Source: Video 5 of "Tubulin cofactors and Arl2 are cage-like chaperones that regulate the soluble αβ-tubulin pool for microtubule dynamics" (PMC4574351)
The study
The authors purify yeast tubulin cofactors with Arl2, study their biochemistry and structure, and then test in living budding yeast (Saccharomyces cerevisiae) what a mutant Arl2 does to microtubules. The yeast Arl2 is called Cin4; the Q73L mutation is designed to block GTP hydrolysis and lock the protein in its GTP-bound state.

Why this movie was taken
It is one of a set comparing wild-type cells, cells after short or longer induced expression of cin4-Q73L, and cells that always express it. Here, otherwise wild-type cells (strain yJM0562) carry a galactose-inducible cin4-Q73L plasmid (pJM0231) and were induced for 90 min before imaging. Tub1-GFP (tubulin, shown in grey) labels microtubules. Single panel, spinning disk confocal; each frame is a composite of 15 planes 400 nm apart, taken every 5 s for 10 min. The clock in the corner runs from 0 to 600 sec. Scale not stated.

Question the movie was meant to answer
What do the microtubules look like, and how do their lengths change over time, in cells expressing cin4-Q73L for 90 min?

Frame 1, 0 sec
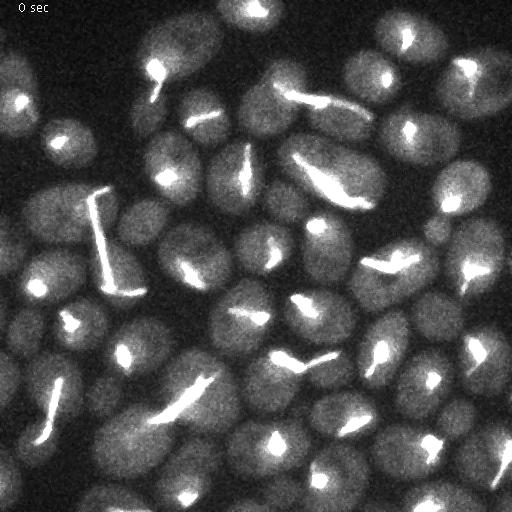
Each budding yeast cell builds its microtubules from a small pool of αβ-tubulin, nucleated at spindle pole bodies embedded in the nuclear envelope. Nuclear microtubules form the spindle that separates chromosomes, while cytoplasmic (astral) microtubules grow and shrink at their plus ends, probing the cortex to position the nucleus and spindle at the bud neck. Cin4 (Arl2) works with the tubulin cofactors that assemble, maintain and recycle tubulin dimers. Cin4-Q73L should stay GTP-bound, so 90 min of its expression tests whether an intact GTPase cycle is needed for normal microtubule length and dynamics.

At this point the cells still hold assembled arrays. Tub1-GFP marks compact foci or short bars, probably pole-body clusters and short spindles, and many carry a thinner cytoplasmic microtubule. One mother–bud pair has a long, thin spindle through the neck with an astral microtubule bent away at each end, as in anaphase; other cells send a microtubule into the bud. The cells are thus at mixed cycle stages, with no uniform arrest evident. A cytoplasmic haze of Tub1-GFP, probably mostly unpolymerized tubulin, fills every cell; some small cells or buds show only this. One frame cannot reveal dynamics, or a mutant effect without the wild-type comparison.

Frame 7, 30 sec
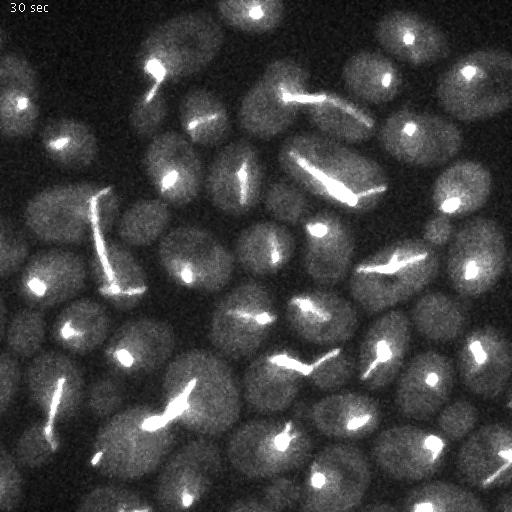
The cytoplasmic microtubules are still dynamic, so 90 min of Cin4-Q73L has not frozen the arrays. Within 30 s several cells lose short arms, leaving little more than a compact Tub1-GFP focus, which fits depolymerization after catastrophe, although an arm could also fold back along the spindle in projection. Other cells do the opposite: one extends a new short arm from its focus by 25–30 s. Neighbouring cells therefore switch independently, rather than losing polymer together.

Astral microtubules also pivot about their poles. In the large elongated cell, one swings away from the main bundle toward the cell end, probably through motor or cortical forces. The anaphase spindle keeps nearly the same length.

In the large pair below, the spindle shifts slightly into the neck, while a separate Tub1-GFP spot appears at the far cortex at 15 s and lengthens into a short rod. It may be a detached microtubule or one whose link to the pole is too faint to see; its origin is unclear.

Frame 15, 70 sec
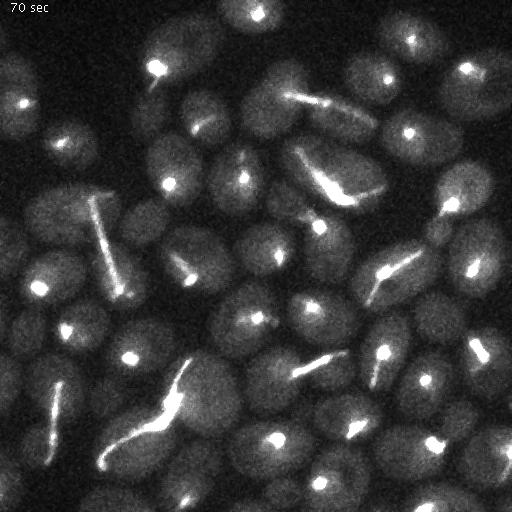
The arrays keep switching between growth and shrinkage cell by cell. One cell extends a cytoplasmic microtubule from its focus from about 45 s, while a neighbour's arm lengthens slightly, then is gone by 65 s. In the anaphase pair, the bud-side astral microtubule falls back to a stub while the spindle keeps its length, so loss of astral polymer need not accompany spindle collapse.

Force transmission also persists. One mother's spindle moves into the neck and lines up with its bud-directed microtubule, mostly between 50 and 65 s. The microtubule's tip stays near the bud cortex while the pole approaches it, which probably reflects cortical pulling, perhaps by dynein, with shortening or sliding at the cortex. Elsewhere an arm swings abruptly about its pole at 45–50 s.

The separate rod in the large pair now joins the spindle through a long astral microtubule that curls at the far cortex, so it was more likely that microtubule's distal end than a detached fragment.

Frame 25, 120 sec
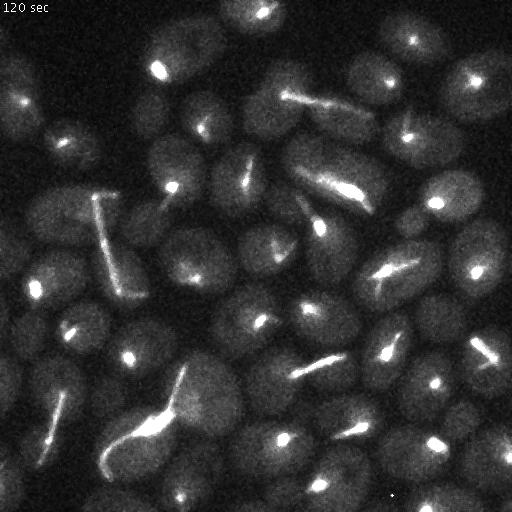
Cin4-Q73L cells can still run through loss and renewal of cytoplasmic polymer at a single pole. One cell shows this fully: its arm shortens from 70 s, is gone by about 95–105 s, and a new arm rises on the opposite side of the same focus by 110–120 s. Emergence on the other side suggests fresh nucleation at the pole body rather than rescue of the old microtubule.

In the anaphase pair, the bud-side stub regrows into a long astral microtubule while the spindle barely changes length, so enough polymerizable tubulin remains to rebuild an array. Two cells lose the microtubule pointing toward their bud by about 80 s, and their foci stay in the mother; another extends one toward an adjacent small cell or bud.

In the large pair, the spindle shifts farther into the lower cell as that side's astral microtubule keeps curling along the cortex. This fits cortical pulling or sliding, probably by dynein, although pushing from the opposite microtubule could contribute.

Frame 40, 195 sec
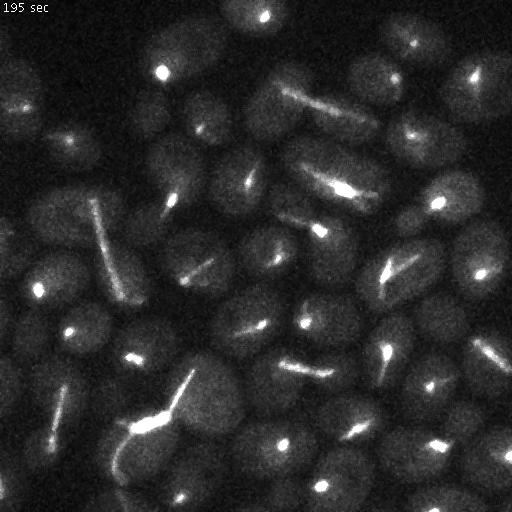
The arrays keep exchanging polymer pole by pole, and growth can be sustained: one mother cell's arm rises from its focus at about 145 s and lengthens steadily through 195 s. Its neighbour swaps a faint arm on one side of the focus for a longer one on the opposite side, again suggesting new nucleation.

A spindle is also lengthening. In a mother beside a dim, probable bud, a bright short bar grows longer and thinner through this interval, which fits early anaphase sliding. The long anaphase spindle keeps its length while its mother-side astral microtubule shrinks away by about 170 s and the bud-side one falls from 180 s to a stub by 195 s, so its poles lose polymer separately.

Positioning forces still act. One spindle shifts toward the neck and aligns with its bud-directed microtubule by 180–195 s, supporting bud-directed pulling, probably by dynein. Another bud-directed microtubule sweeps across the bud while its pole barely moves, so reaching the bud is not enough for net movement. A short spindle spanning the neck swings abruptly between 145 and 160 s.

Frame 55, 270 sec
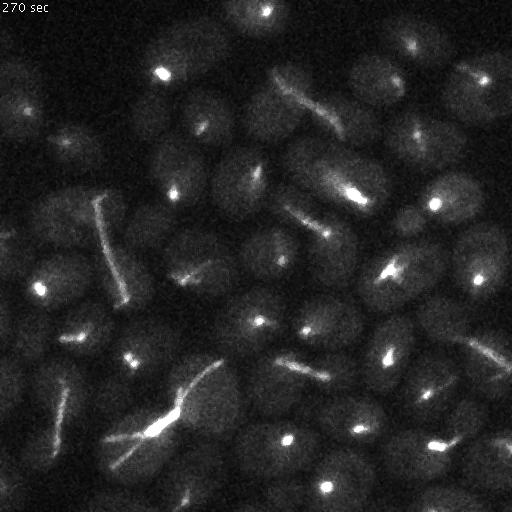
Anaphase begins in another cell: a bright compact spindle beside a neck resolves into two foci, and their separation roughly doubles between 210 and 270 s as the leading one heads for the bud. Because both ends can be followed apart, an overlapping astral microtubule would not explain it. The spindle already lengthening beside a dim, probable bud grows by about a fifth and sends a microtubule toward that bud. Spindle sliding therefore still works with Cin4-Q73L present.

Forces on both poles reposition the spindle in the large pair. The microtubule in the upper cell sweeps its tip along the cortex and bows, while the spindle rotates toward the mother–bud axis and moves back toward the neck, reversing its earlier shift. Meanwhile the lower pole's second microtubule grows from a stub to a long arm. Cortical pulling above, pushing by the new arm, or both could explain this.

Polymer turnover stays local. The large elongated cell loses most of its long arms by about 245–270 s, and several other cells shorten or lose theirs, yet one bare focus grows a new arm from about 230 s. In the anaphase pair, the mother-side pole regrows a short astral microtubule by 245 s while spindle length holds.

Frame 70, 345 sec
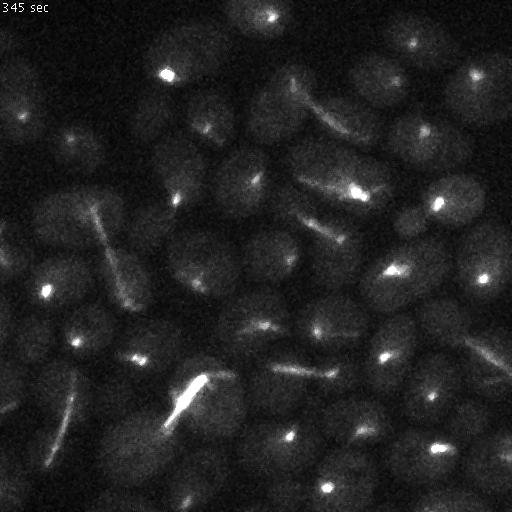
The large pair's spindle crosses the neck into the upper cell, mostly by 310 s, then nearly stops. Its length stays about the same, so this is transport rather than elongation. The upper pole advances as its astral microtubule bends along the cortex and the stretch between pole and tip shortens, which fits sliding and pulling, probably by dynein. The lower arms reduce to one visible arm by 295 s and then to a short tail at the neck by 310 s. No lower arm is then seen reaching the far cortex, which favours pulling, although an arm outside the imaged planes could still push.

Elsewhere anaphase continues. The two poles that parted earlier move about half as far apart again, carrying one toward the bud, and the spindle beside the dim, probable bud lengthens a little more. By contrast, a steady slender spindle across another neck keeps its pole-to-pole length while an astral microtubule grows out beyond its mother-side pole, which only makes it look longer. The established anaphase spindle dims but does not visibly break.

Astral turnover remains independent: one budded cell loses its bud-directed microtubule by 310 s and two others lose their arms, while the large elongated cell rebuilds a long arm.

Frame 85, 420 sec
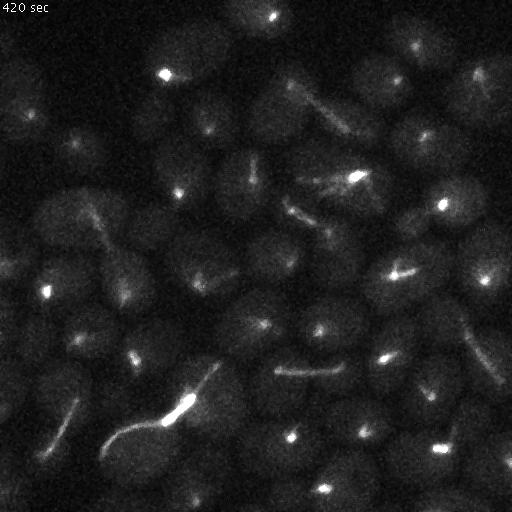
The large pair's spindle reverses again, backing through the neck toward the lower cell until about 395 s, then nearly stopping. A long astral microtubule appears from the lower pole between 350 and 355 s and then bends along the lower cortex, while the upper one straightens. This suggests tension between cortical anchors, with the lower side winning, probably through dynein. The lower microtubule spans much of the cell within one 5 s step, far too fast for growth, so it had probably been hidden from view and swung into the imaged planes.

The established anaphase spindle dims and loses continuity on the bud side of the neck by about 420 s, leaving a bar in the mother and a separate bud-side focus. This fits late-anaphase disassembly, although bleaching or tilt could contribute. In the cell that recently entered anaphase, the poles keep separating and the leading one is now in the bud; a gap near its mother-side pole comes and goes between frames, so it is probably tilt or focus rather than breakage. The spindle beside the dim, probable bud swings until its leading pole meets that cell's edge.

Elsewhere turnover continues: two foci grow new arms, while another loses its long one by 395 s.

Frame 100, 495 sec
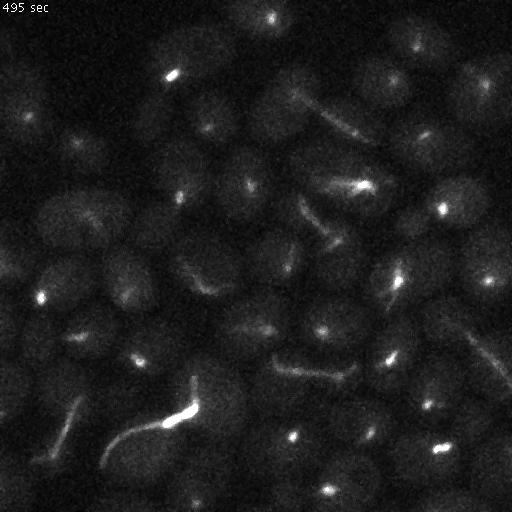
Mitotic exit now seems to be completed in the established anaphase pair, despite Cin4-Q73L. The bar left in the mother recedes from the neck from 430 s and is almost gone by 460 s, leaving a weak focus in each cell. Other spindles persist, so bleaching alone would not explain this; it fits spindle disassembly after the poles have separated. In the cell that entered anaphase more recently, the spindle reads as continuous by 480–495 s, and its poles have nearly stopped moving apart since about 450 s. Its mother-side pole then extends an astral microtubule.

In the brightest pair, the spindle pivots abruptly between 470 and 480 s about the pole at the neck. A second upper arm appears beside the long one by 460 s; afterward only a shorter, steeper arm remains, while the opposite astral microtubule stays curved along its cortex. Loss or release of the old upper arm probably changed the force balance. The upper pole swings away from the cortex both arms pointed to, so pulling by the new one is an unlikely cause, though it might push.

Elsewhere turnover continues: one arm shortens to its focus, another grows, and a third spindle loses its bud-directed microtubule by 480 s.

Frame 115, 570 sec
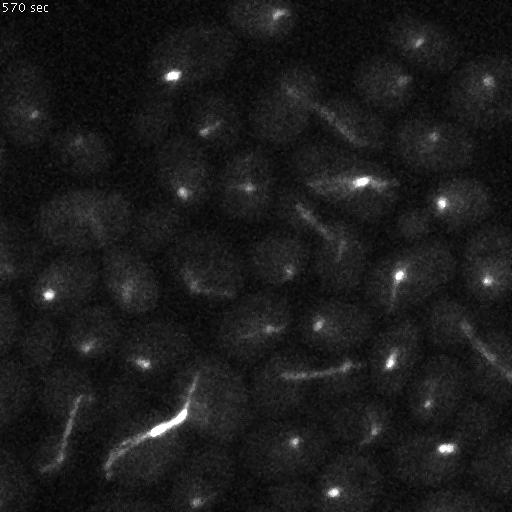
Opposing cytoplasmic microtubules still reposition the spindle in the brightest pair. The upper arm lengthens by about 545 s as its pole backs away and its tip stays near the upper cortex. The lower array shortens and straightens, and the spindle tilts into line while creeping into the lower cell at nearly constant length. This fits lower cortical pulling, probably through dynein, though pushing by the growing upper arm could help. By 570 s the lower arm splays into two strands, so it probably contains at least two microtubules.

Polymer turnover remains local late in the recording. The large elongated cell rebuilds long arms on both sides of its bright focus by 560–570 s, while several neighbours retract theirs to a focus. The steady slender spindle loses an astral stub by 510 s, then shows short ones at both ends by 570 s with little length change. The spindle that finished separating its poles also holds its length, while a mother-side astral microtubule stays attached. Neither general polymer loss nor freezing is evident with Cin4-Q73L.

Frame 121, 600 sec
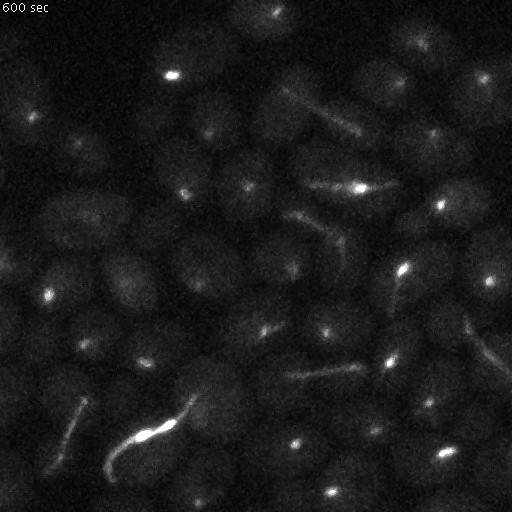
Cortical sliding now looks like the main force on the brightest pair's spindle. The spindle keeps drifting into the lower cell at constant length, while the lower astral microtubules keep roughly the same contour length and curl farther along the cortex into a hook. That fits side-on capture and pulling, probably by dynein. The upper arm's tip withdraws in the same direction as its pole, and the arm swings toward the spindle axis between 590 and 595 s, as if released from the cortex and towed. Pushing by this arm, which I allowed earlier, is therefore unlikely to drive this last stretch.

Catastrophe and regrowth continue independently. One cell's long arm disappears by about 590 s; another focus raises a short arm around 580–590 s and loses it by 600 s. A slender central spindle extends astral microtubules at both ends, and the large elongated cell keeps both long arms.

After ten minutes, Cin4-Q73L cells still assemble, lose and use microtubules; subtler changes in length or rates need wild-type measurements.

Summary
Tub1-GFP marks microtubules nucleated at spindle pole bodies. Nuclear polymer forms the spindle, while astral microtubules probe the cortex and position it. After 90 min of Cin4-Q73L induction, cells at mixed cycle stages keep assembling, losing and rebuilding astral arms, each pole on its own schedule. One arm disappeared by about 95–105 s and a new one rose on the opposite side of the focus by 110–120 s; another grew steadily from 145 to 195 s.

Mitosis also proceeds. One compact spindle split into two foci that moved nearly fourfold farther apart between 210 and 450 s, placing one pole in the bud. A second spindle roughly doubled in length between about 90 and 300 s, and two slender ones lengthened by about half or more over the movie. The established anaphase spindle changed little in length, lost continuity by 420 s and was almost gone by 460 s, consistent with mitotic exit.

Arms still transmit force. In the brightest pair, the spindle crossed the neck by 310 s, backed out until about 395 s, pivoted at 470–480 s, and drifted into the lower cell by 600 s, at nearly constant length. Arms bent along the cortex favour pulling, probably by dynein, which slides astral microtubules along the cortex in other yeast cells (PMC6080947). The Tub1-GFP signal dims throughout, probably through bleaching, so late short or absent arms may be partly undetected.

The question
The movie answers this partly. Cells expressing cin4-Q73L for 90 min contain compact foci or short spindles, slender spindles, and astral arms ranging from none to much of a cell's length (0, 120 and 270 sec). Arm lengths change within tens of seconds, by growth, shrinkage, complete loss and regrowth, without synchrony between cells, and several spindles elongate. Long arms persist or re-form in a few cells at 600 sec, while many show only a focus. Microtubules are therefore neither frozen nor generally lost. In single companion movies, a crude late-movie count finds elongated structures most common in wild type, somewhat less so here, and scarce after 180 min of induction. Whether individual microtubules here are shorter or differently dynamic than normal still needs tracked lengths, a scale, bleaching correction and matched replicates.

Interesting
1. One short, bright spindle shuttles through the neck without elongating (270–600 s), while other spindles in the field do elongate. It may be held before anaphase while opposing astral forces compete. The movement is clear; the delay is a guess from one pair. Imaging a securin (Pds1) reporter, with and without Dyn1, in wild-type and mutant cells would test both ideas.

2. A pole can lose an arm and raise another on its opposite side (70–120 s). This suggests fresh nucleation rather than rescue, with moderate confidence, because a pivoting or out-of-focus stub could mimic it. A pole-body marker plus a plus-end marker such as Bik1, imaged faster in 3D, would separate these.

3. One slender spindle spans its neck for ten minutes with no net elongation, while four others lengthen, so Cin4-Q73L does not block elongation outright. It may have reached a plateau, as the spindle that split its foci did after about 450 s, or be limited by sliding motors or tubulin supply. Confidence is low, since tilt can hide length changes. Tracking pole-to-pole distance in 3D with a pole marker, against wild type, would test whether Cin4-Q73L alters the rate or final length.

